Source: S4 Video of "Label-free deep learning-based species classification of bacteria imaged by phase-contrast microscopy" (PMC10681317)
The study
The authors load a mix of four bacterial species into microfluidic chips with narrow traps, film them by phase contrast (100x oil objective) with or without antibiotics, and train neural networks to name the species in each trap. Species labels come from fluorescent probes applied after filming. They also test images reduced to lower resolution.

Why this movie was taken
It is the example for Pseudomonas aeruginosa (DA6215), one of four such movies, one per species. The signal is label-free phase contrast; the colours appear to be a false-colour scale of image intensity (dark blue low, yellow high), not a fluorescent marker. About 22 narrow vertical panels stand side by side, apparently the same trap at pixel widths rising from 3 (left) to 52 (right); the leftmost panel looks like a version with its pixels shuffled, but no labels confirm this. Images were taken every 2 min for about an hour (32 frames). No clock or scale bar. Whether this trap received antibiotic is not stated.

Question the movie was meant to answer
What can be seen of the cells and of any change over time in the trap, and how does this depend on image resolution?

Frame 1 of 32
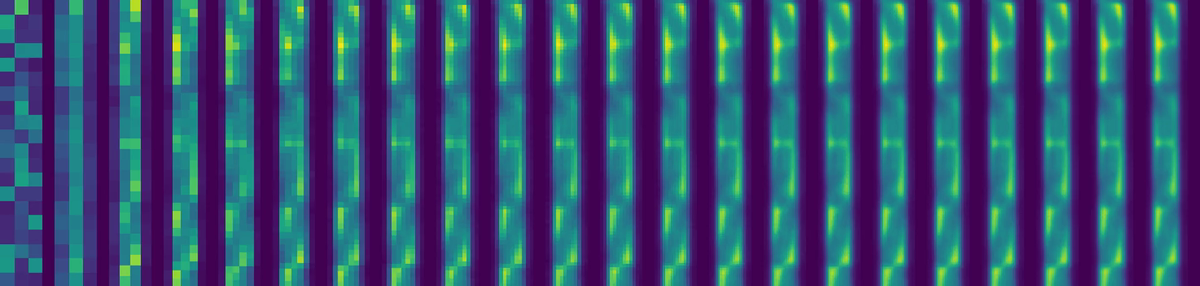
The system is a short file of Pseudomonas aeruginosa, Gram-negative rods confined in a trap scarcely wider than a cell. In chips of this kind, medium flows past and supplies nutrients; each rod lengthens by inserting new wall along its sides, builds a septum at midcell and splits, and the growing file pushes surplus cells out of the open end. In rich medium this species typically doubles in roughly half an hour or somewhat longer, so an hour could show a division or two per cell. If an antibiotic is present, growth might slow or cells might change shape. The experiment asks whether shape, packing and growth identify the species, and how much resolution that requires.

At this moment the trap is occupied along its visible length. Phase contrast reports differences in optical path, so the smooth mid-intensity stretches are probably cell bodies, and the brighter wedges along alternating walls are probably medium-filled gaps beside rounded or slightly tilted poles. A faint crossband near the middle could be a septum or two abutting poles; one frame cannot decide. The finer panels resolve these junctions, whereas at about three pixels across only an occupied channel remains, and the apparently shuffled version loses even the file's order. Growth cannot yet be judged.

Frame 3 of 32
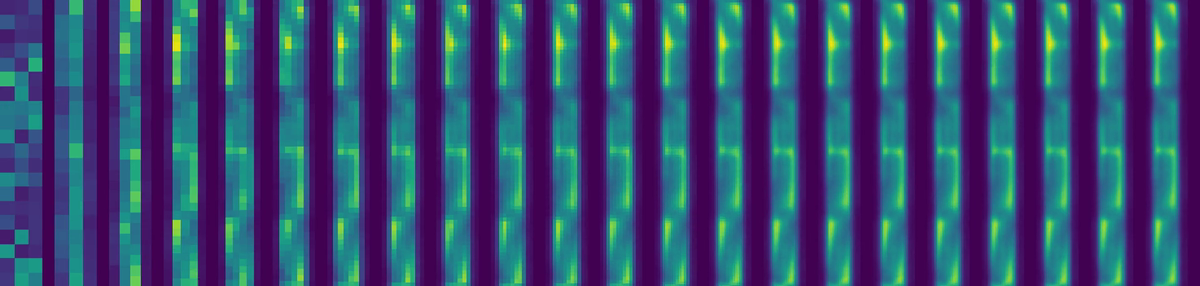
The cells are growing, and their elongation is pushing the file toward the lower end of the trap. The uppermost bright junction barely moves over these 4 minutes, while the midfile crossband shifts downward, the gaps beyond it shift further, and the lowest slanted junction is carried almost out of view. Displacement that increases with distance is what rods lengthening all along the file would produce; medium flow or stage drift would move everything equally. Spacing below the fixed junction has stretched by roughly 8%, which, if sustained, implies a doubling time of about 35 minutes. Any antibiotic present has therefore not arrested elongation so far.

The crossband also becomes brighter and better defined. It is probably a septum maturing, or new poles rounding apart so that medium enters between them, though a slight change in cell tilt could look similar. The finer panels show this graded shift clearly; at three pixels, it is reduced to ambiguous changes in a few blocks.

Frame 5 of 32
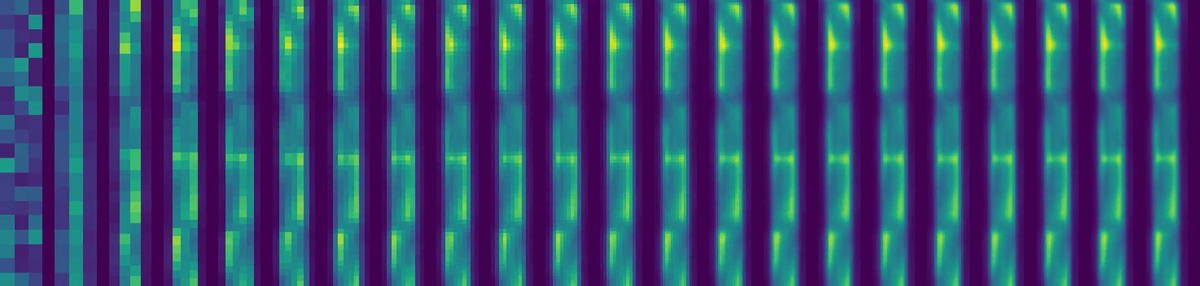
The rods keep elongating at a steady pace, still pushing the file downward. Over these 4 minutes the upper junction stays almost fixed, the midfile crossband moves away from it in both 2-minute steps, and the gap below moves farther still. Spacing below the fixed junction grows by another 6–7%, so I would widen the earlier doubling estimate to about 35–45 minutes. Wall synthesis is therefore continuing, with no sign of antibiotic arrest. The lowest boundary has now left the view.

The crossband travels with the cells, so it is a cell boundary rather than a trap feature. It now brightens toward both walls and stays dimmer between, which fits medium wedging in beside a constricting septum or two rounding poles. Full separation is not visible.

At three pixels wide, the crossband's bright block spreads over two, probably because the boundary straddles pixels. The leftmost version rearranges every frame while the cells move smoothly, supporting random shuffling.

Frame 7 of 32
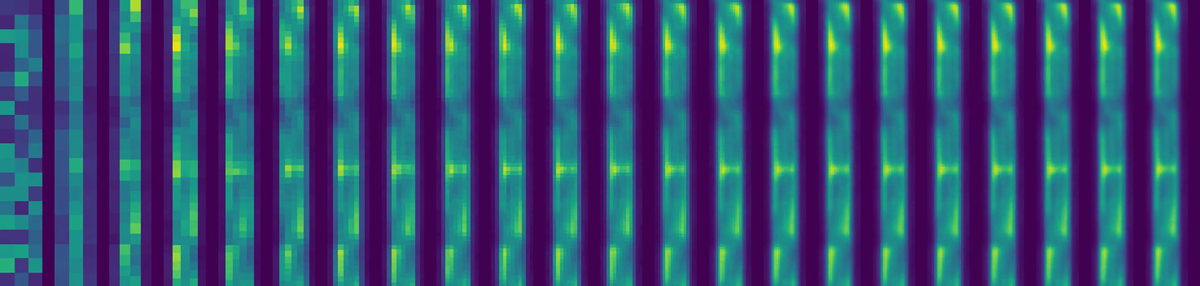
The two cells meeting at the midfile crossband are probably daughters now coming apart, while the file keeps elongating. The boundary is even across the trap for the first 2 minutes; in the last step it becomes a one-sided wedge, brightest at one wall, like the older junction above. At the same time the bright rim along the opposite wall beside the lower cell fades near the boundary and a faint one appears on the wedge side. The lower cell's upper end has therefore probably shifted sideways, as a pole can once its envelope is largely split and growth pressure pushes it off axis. A tilted but still joined pair could look similar, so separation remains unproven.

Growth holds its pace: the fixed junction moves little, and the length from it to the lower gap stretches about 7% in 4 minutes, within the earlier 35–45 minute estimate.

At three pixels wide, the crossband block brightens, then dims, mostly from pixel alignment; the sideways shift is lost.

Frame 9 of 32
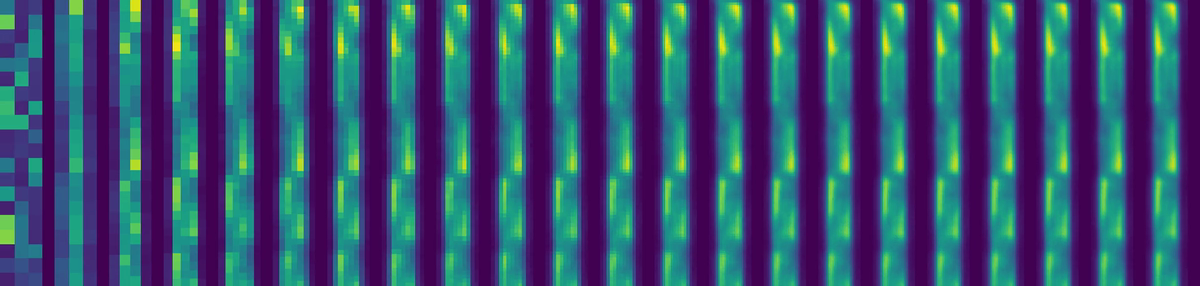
The midfile daughters have now almost certainly separated, and their new poles slip past each other under the file's growth pressure. First, medium opens a wedge between them at one wall while the far side still looks closed, as if the pair were hinged there. Within the next 2 minutes the crossband vanishes and bright gaps lie along opposite walls above and below the junction. The upper cell's bright rim switches walls, so its lower end has probably swung across the trap. Offset poles are hard to explain with an intact septum, which settles the earlier doubt about separation, although the split itself is too fast or too small to see.

The lower gap moves down in the first step but barely in the second, so spacing from the fixed junction grows only about 3–4%. Probably the sideways slip absorbed some elongation; a brief growth slowdown is possible.

The switch between walls survives with just two pixels across the file, but not in the three-pixel panel.

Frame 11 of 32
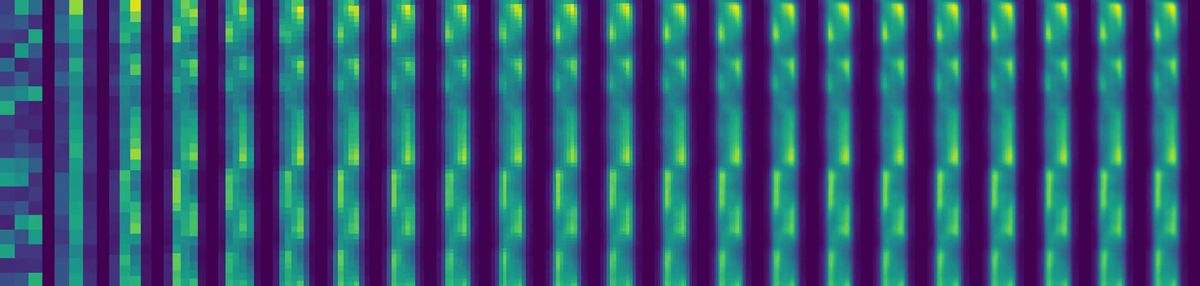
The growing file has given way near its upper end, and the cells below have slipped back up the trap. For the first 2 minutes little moves; in the second step the wedge of medium at the upper junction shortens, a new gap opens just below it along the opposite wall, and the midfile gaps jump upward by roughly 3–4% of the visible length. A bright band crossed the trap at this upper junction from the start and was already fading; it now vanishes, leaving offset gaps with a medium-free stretch between them, just as happened at midfile. The cell below has therefore probably swung its upper end into the wedge and slid alongside its neighbour, so the same kind of pole slip has occurred at a second contact.

This is repacking rather than shrinkage: the topmost wedge stays in place, and spacing among the lower gaps increases by about 7–8%, although tilting may add to that. Probably elongation loaded the jammed file until the contact slipped. The upper junction used earlier as a fixed reference no longer serves for growth estimates.

At three pixels wide, the midfile bright block moves up by one and a block at the slipped contact darkens sharply, but the switch between walls is lost.

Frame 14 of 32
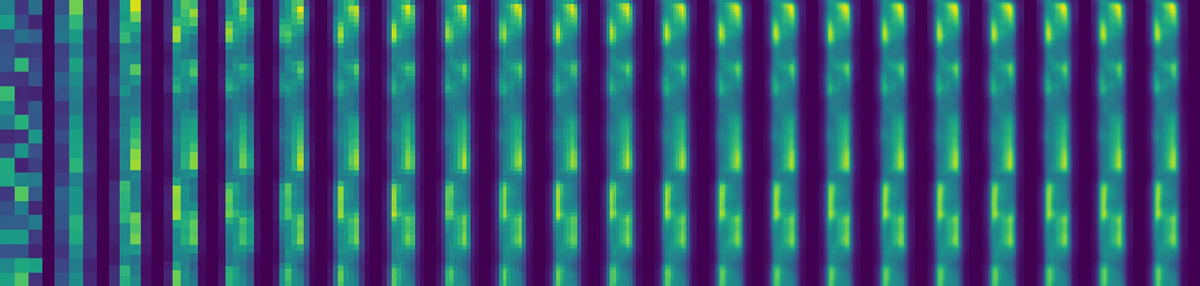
The cell below the midfile junction is probably dividing, or showing a fresh pair of poles, while the relocked file resumes its downward push. A faint bright line appears about halfway between that junction and the next one below, where gaps on opposite walls now meet; it is barely detectable at first and spans the trap after 6 minutes. It resembles the earlier midfile crossband, so a second septum or newly parted poles is the likeliest reading, though poles already separate and squaring up could look alike.

Elongation proceeds in small, regular steps. The upper gap at the slipped contact stays almost still, the next junctions creep down slightly, and the lower gaps travel about three times as far, with no further jump. From the still gap to the lowest gap, spacing grows by about 7% in 6 minutes. That would mean doubling in roughly an hour, slower than the earlier 35–45 minutes, though this is a rough comparison because the reference and packing have changed. Part of the gain occurs at the midfile junction, where the gaps on opposite walls draw apart and the medium-free stretch between them lengthens. The separated poles are probably overlapping more, or a tilted cell is lengthening there.

At three pixels wide, a darker block now appears at this junction, a weak trace that pixel alignment could also produce.

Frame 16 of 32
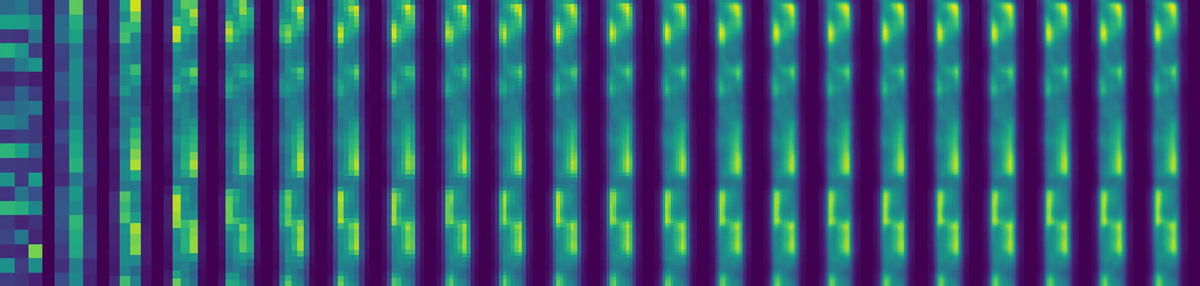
The new bright line below the midfile junction strengthens into a full-width crossband, so a second septum or pair of fresh poles is maturing there, probably in the lower of the two earlier daughters. It moves down with the cells and cleanly divides the gap on one wall from the gap on the other; fully separate poles pressed square against each other remain possible.

The file is still locked at the slipped contact and keeps elongating, apparently more slowly than at the start. The upper gap stays still, the next junction creeps down slightly, and the lower gaps travel up to about three times as far, in near-equal 2-minute steps with no slip. The stretch from the still gap to the lowest one lengthens by about 4% in 4 minutes, which would mean doubling in roughly 65–80 minutes. This interval shares its reference with the last one, so a decline from the earlier 35–45 minutes is becoming more credible. A slow antibiotic effect, friction in the jammed file or tilting cells could each explain it; the frames cannot choose.

At the midfile junction, the gaps on opposite walls continue drawing apart slightly, consistent with growing pole overlap or a lengthening tilted cell.

At three pixels wide, the darker block there persists throughout, so it is probably a real trace of the junction.

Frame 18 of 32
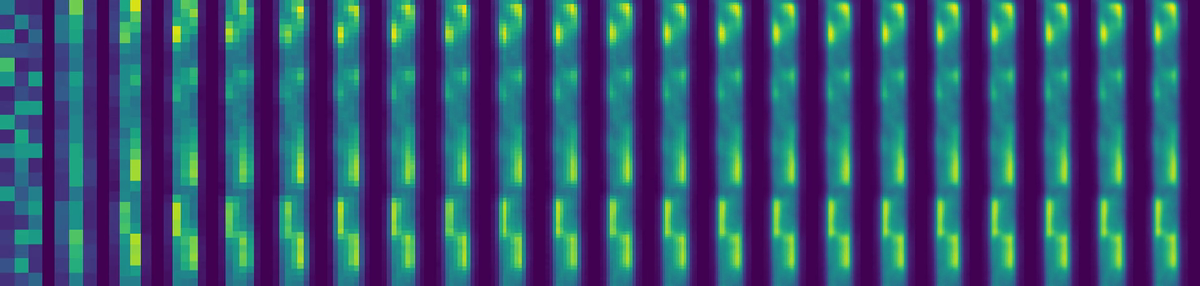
The file is still anchored at the slipped contact, and its cells are elongating faster than the last note suggested. The upper gap does not move, the next junction creeps down, the midfile junction moves two to three times as far, and the gaps below it move slightly farther again. The lowest gap is carried out of view. From the still gap to the lowest one that remains, spacing grows by about 6% in 4 minutes, equivalent to doubling in roughly 45–50 minutes.

That weakens the case for progressive slowing: the earlier dip probably came partly from packing friction and measurement error, though a mild antibiotic effect remains possible. The gaps flanking the midfile junction have stopped drawing apart, so the gain is spread along the file, as lateral wall insertion would produce. The earlier daughters have perhaps settled against each other. The newer crossband below them persists across the trap and travels with the cells, a little less sharply than before, so the pair it divides stays aligned with no sign yet of its poles slipping.

At three pixels wide, the junction's darker block fades, then reappears one block lower, so this panel still tracks the movement coarsely.

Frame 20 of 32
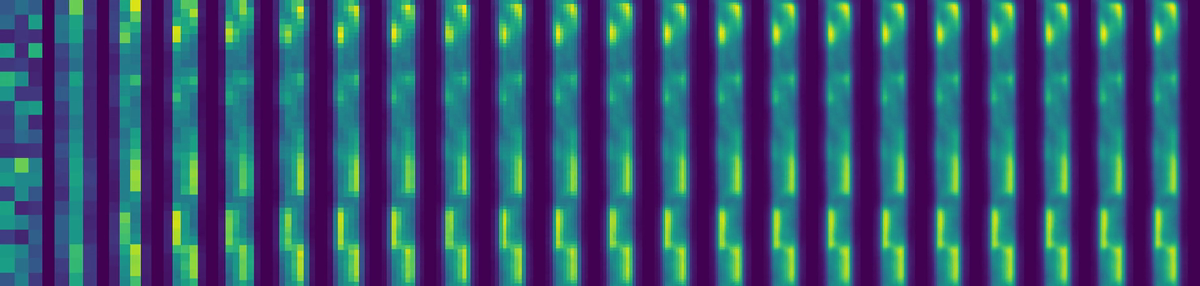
The rods keep elongating at the same pace as in the last interval, still from a file anchored at the slipped contact. The upper gap stays put, the next junction creeps down slightly, the midfile gaps move about three times as far, and the lowest gap farther still, in fairly even 2-minute steps without a slip. From the still gap to the lowest gaps, spacing grows by about 6%, again implying doubling in roughly 45–50 minutes. Two matching intervals make the earlier 65–80 minutes look more like packing friction or measurement error than progressive inhibition, though a mild, stable antibiotic effect cannot be excluded.

The gaps flanking the midfile junction keep their separation, so the daughters remain settled against each other. The faint pair of gaps below the anchor neither spreads nor brightens clearly, giving no evidence of a new division there.

At three pixels wide, the lowest bright block steps downward, but the distribution of growth is lost.

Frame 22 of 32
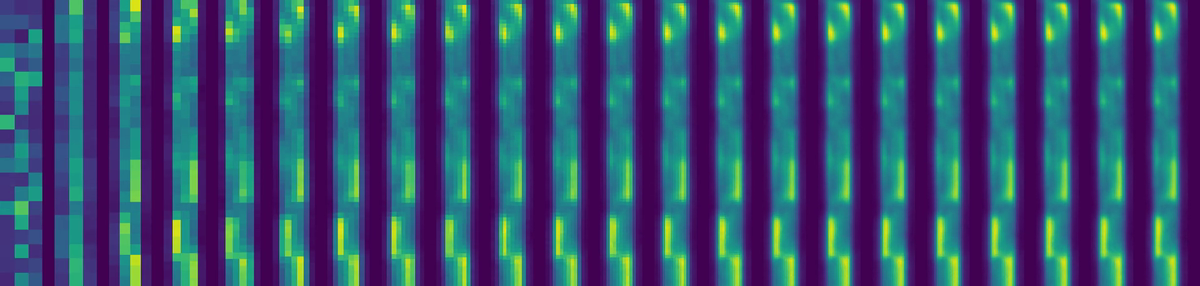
The file keeps elongating against the slipped contact, still with steady sliding and no new jump. The upper gap does not move, the faint pair below it creeps down, the midfile gap moves about one and a half to two times as far, and the lowest junction a little over twice as far. Spacing from the still gap to that junction grows by about 5%.

That is slightly less than in the last two intervals, but a difference of about 1% is within measurement error. Pooling all intervals since the slip gives a more reliable doubling time of roughly 55 minutes, slower than the 35–45 estimated at first. The reference and packing changed between those periods, so friction, tilt or a mild drug effect could account for it; sustained wall synthesis rules out full arrest.

The faint pair keeps its spacing and brightness, so there is still no visible division there.

At three pixels wide, the bright midfile run extends one block downward in the first step, then stops, hiding the continuous growth.

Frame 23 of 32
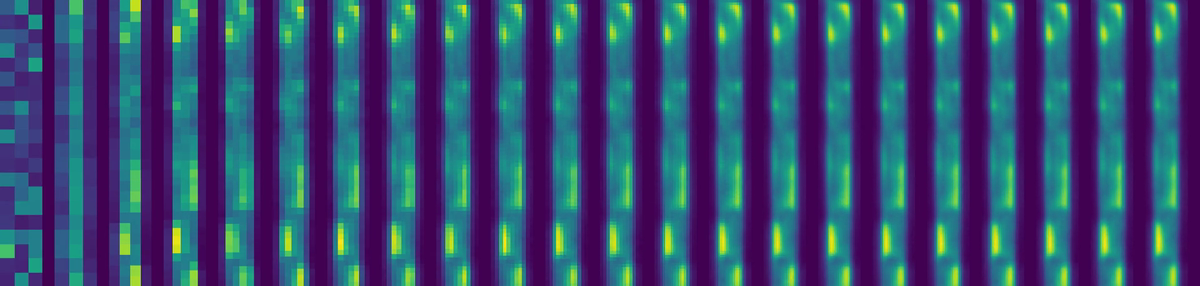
The two cells on either side of the lower crossband now slip past each other, the third contact in this file to give way. The bright band that crossed the trap disappears within these 2 minutes, and the gaps on opposite walls that met at it are now separated by a medium-free stretch, as happened at midfile and then at the upper contact. Offset poles are hard to explain with an intact septum, so these cells have almost certainly separated. If the band was a septum, this completes a second division; it could instead have been older poles held square.

The cells above the slip advance toward it. The upper gap hardly moves, but the faint pair and the midfile gaps move down about twice as far as in a typical recent step, by up to 2–3% of the visible length. The file has probably released stored compression toward the newly overlapping poles. Gap spacing across this step therefore mixes growth with repacking and should not be used for a doubling time.

The faint pair drifts as a unit and does not brighten, so it still gives no sign of a maturing septum. The lower gap becomes shorter and more concentrated, as expected if the neighbouring pole has swung in beside it.

At three pixels wide, a darker block appears near the lower end at the new overlap, while the midfile bright stretch merely evens out.

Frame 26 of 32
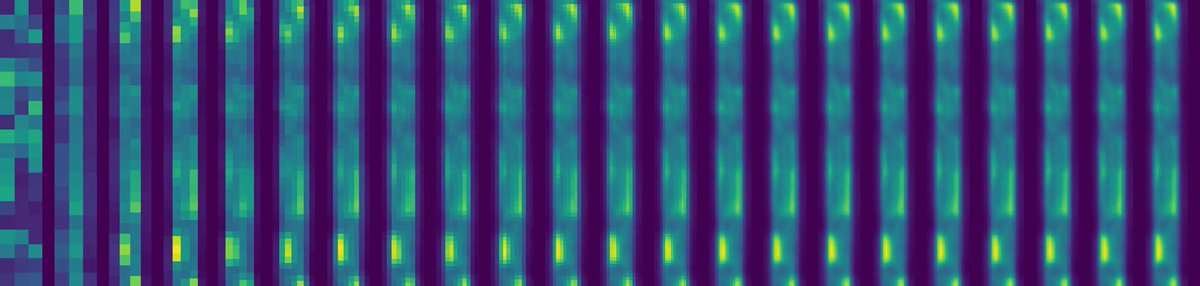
The file keeps elongating against its anchored contact, with no further slip, but growth looks slower. The upper gap stays still, the faint pair creeps down, and the lower gaps move roughly two to three times as far. Spacing from anchor to lower gaps grows by roughly 3–5% in 6 minutes, depending on which gap is used, implying doubling in about 85–140 minutes against the pooled 55. Settling after the last slip, friction, measurement error or a mild drug effect could explain this; one interval cannot choose.

The faint pair dims and its two gaps draw slightly together, the reverse of new poles rounding apart. The abutting cells are probably straightening and squeezing out medium, and the bright rim along the cell below also fades, as recentring would produce. The crossband lost near the lower end does not return, so the poles there stay offset.

At three pixels wide, a darker stretch below the anchor persists, but the narrowing is lost.

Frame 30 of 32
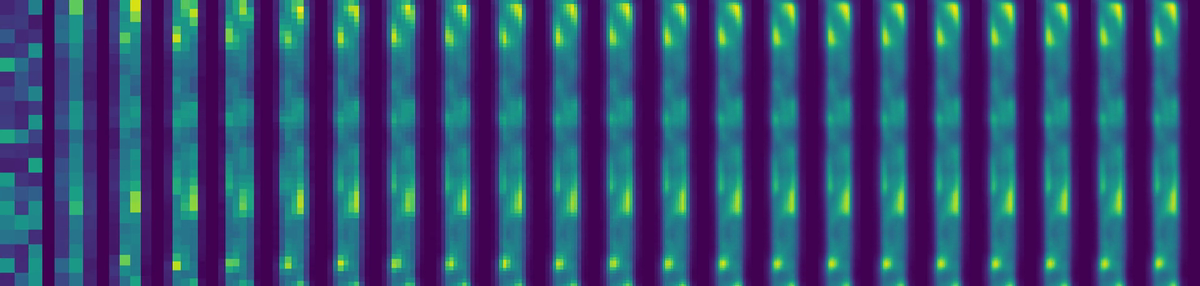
The file is repacking gradually while its cells keep elongating. The slipped contact that served as an anchor begins creeping down about halfway through, by roughly 1–2% of the visible length in all, so it is no longer a fixed reference. Growth continues: from that contact to the small midfile gap, spacing increases by roughly 9% in 8 minutes, but to the lowest gap by only about 5%. Taking either as a growth rate would mislead, since the gaps are changing shape.

The lowest gap shrinks steadily to a small pocket, mainly because its upper edge advances. At midfile, the small gap travels down toward the long gap on the opposite wall, which shortens and then brightens sharply in the last step. Cells here are probably straightening and sliding, squeezing medium from one pocket and confining it in another. A new constriction could also pull opposite gaps level, but no septum is clear.

At three pixels wide, the midfile brightening survives as one brighter block; the convergence does not.

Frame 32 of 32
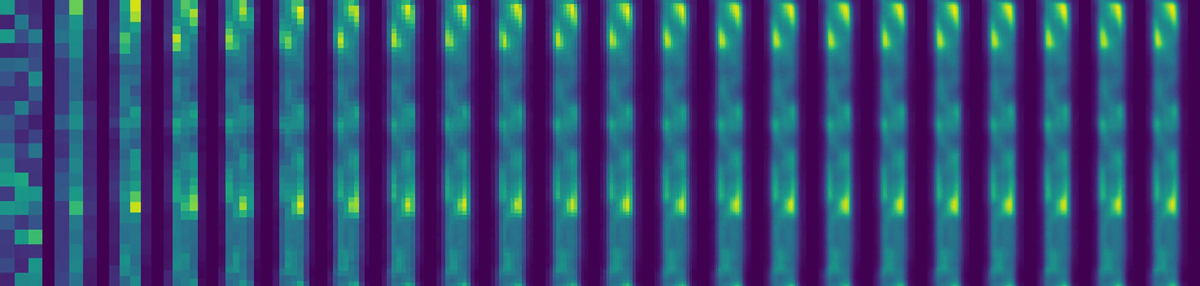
The cells at the lowest junction close up, almost eliminating the medium between them. Their bright pocket dims sharply in the first 2 minutes and becomes a faint, diffuse patch in the next, finishing the shrinkage noted at frame 30. The rods have probably straightened into flusher contact, although out-of-plane tilt could also hide the gap. At midfile, the longer pocket shortens from above and brightens at its lower end, consistent with the same packing process.

Elongation probably continues, because displacement still increases with distance: the upper contact creeps down by about 1% of the visible length, the faint pair by about 2%, and the small midfile gap by nearly 3%. Spacing from the upper contact to that small gap grows by roughly 3% in 4 minutes, but the lower end of the longer pocket hardly moves, so changing gap shapes prevent a reliable rate. No new septum is clear.

Over the hour, sustained elongation rules out rapid growth arrest, but drug exposure remains undetermined. The pocket's loss is plain with two pixels across the file; in the three-pixel panel it is only a modest dimming of one block.

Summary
A file of *P. aeruginosa* rods grows in a trap scarcely wider than one cell. Elongation along the file pushes cells toward its lower end, so displacement increases with distance. For the first 12 minutes, spacing implies doubling in about 35–45 minutes. The midfile crossband moves with the cells, strengthens, then becomes a one-sided wedge. By 16 minutes the two cells have offset poles on opposite walls, so they are almost certainly separate. They are probably daughters, although the septum splitting was not resolved.

The same change, from a crossband to offset poles, follows at two other contacts. Between 18 and 20 minutes the upper contact gives way, and the cells below slip back up. A new crossband then forms below midfile at about 22–26 minutes, strengthens, and is lost between 42 and 44 minutes, when the cells above jump downward. This is probably a second division. Between those slips the file elongates fairly steadily, with a pooled doubling time near 55–60 minutes. From 44 to 50 minutes elongation looks slower, and later repacking makes growth unreliable to measure. By 62 minutes the lowest medium pocket has nearly closed, probably as the rods straighten into flusher contact.

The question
The movie answers it partly. It shows rods in a file, growth (frames 1–5), pole slips at midfile (9), the upper contact (11) and the lower contact (23), a new crossband (14–22), and gap closure (30–32). Finer panels mainly make junctions and small shifts easier to read. With only two pixels across the file, the switch between walls and the pocket's loss survive. At three pixels per panel, the occupied channel, coarse downward movement and some darker blocks at overlapping poles remain, but the geometry of the rearrangements does not. The leftmost version loses spatial order, consistent with shuffling.

One trap cannot show which features distinguish this species or what resolution classification needs. In a later study of seven species using the same approach, a video classifier still worked well on time-lapses reduced to 3 by 7 pixels [PMC12416834], so coarse movement may carry information. Drug exposure remains undetermined, though rapid growth arrest is excluded.

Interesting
1. Three contacts lose a full-width crossband within a single 2-minute step, and the file responds differently each time: it pauses, slips back, or jumps forward. Elongation may load aligned poles until they buckle past each other. I am confident of the three changes, less so of the cause; a pressure change could contribute. Filming faster across trap widths and flow rates, with neighbouring traps as controls, would test this.

2. A new crossband appears about halfway between two junctions and lasts some 16–20 minutes before its cells slip apart. In the study's *K. pneumoniae* movie, new bands also arise between existing ones, which favours a septum, but older poles squaring up could mimic it. Confidence is moderate. A membrane dye or FtsZ fusion, with and without antibiotic, would show whether septa form.

3. From frame 16 to 32, the stretch between the upper contact and faint pair lengthens by well over half, whereas that from the pair to the midfile gap changes little overall. Neighbours may grow unequally, or sliding and tilt may move the gaps. Confidence is low, because gaps are imperfect cell boundaries. Membrane outlines plus pulse-labelling of new wall with a fluorescent D-amino acid would separate these.

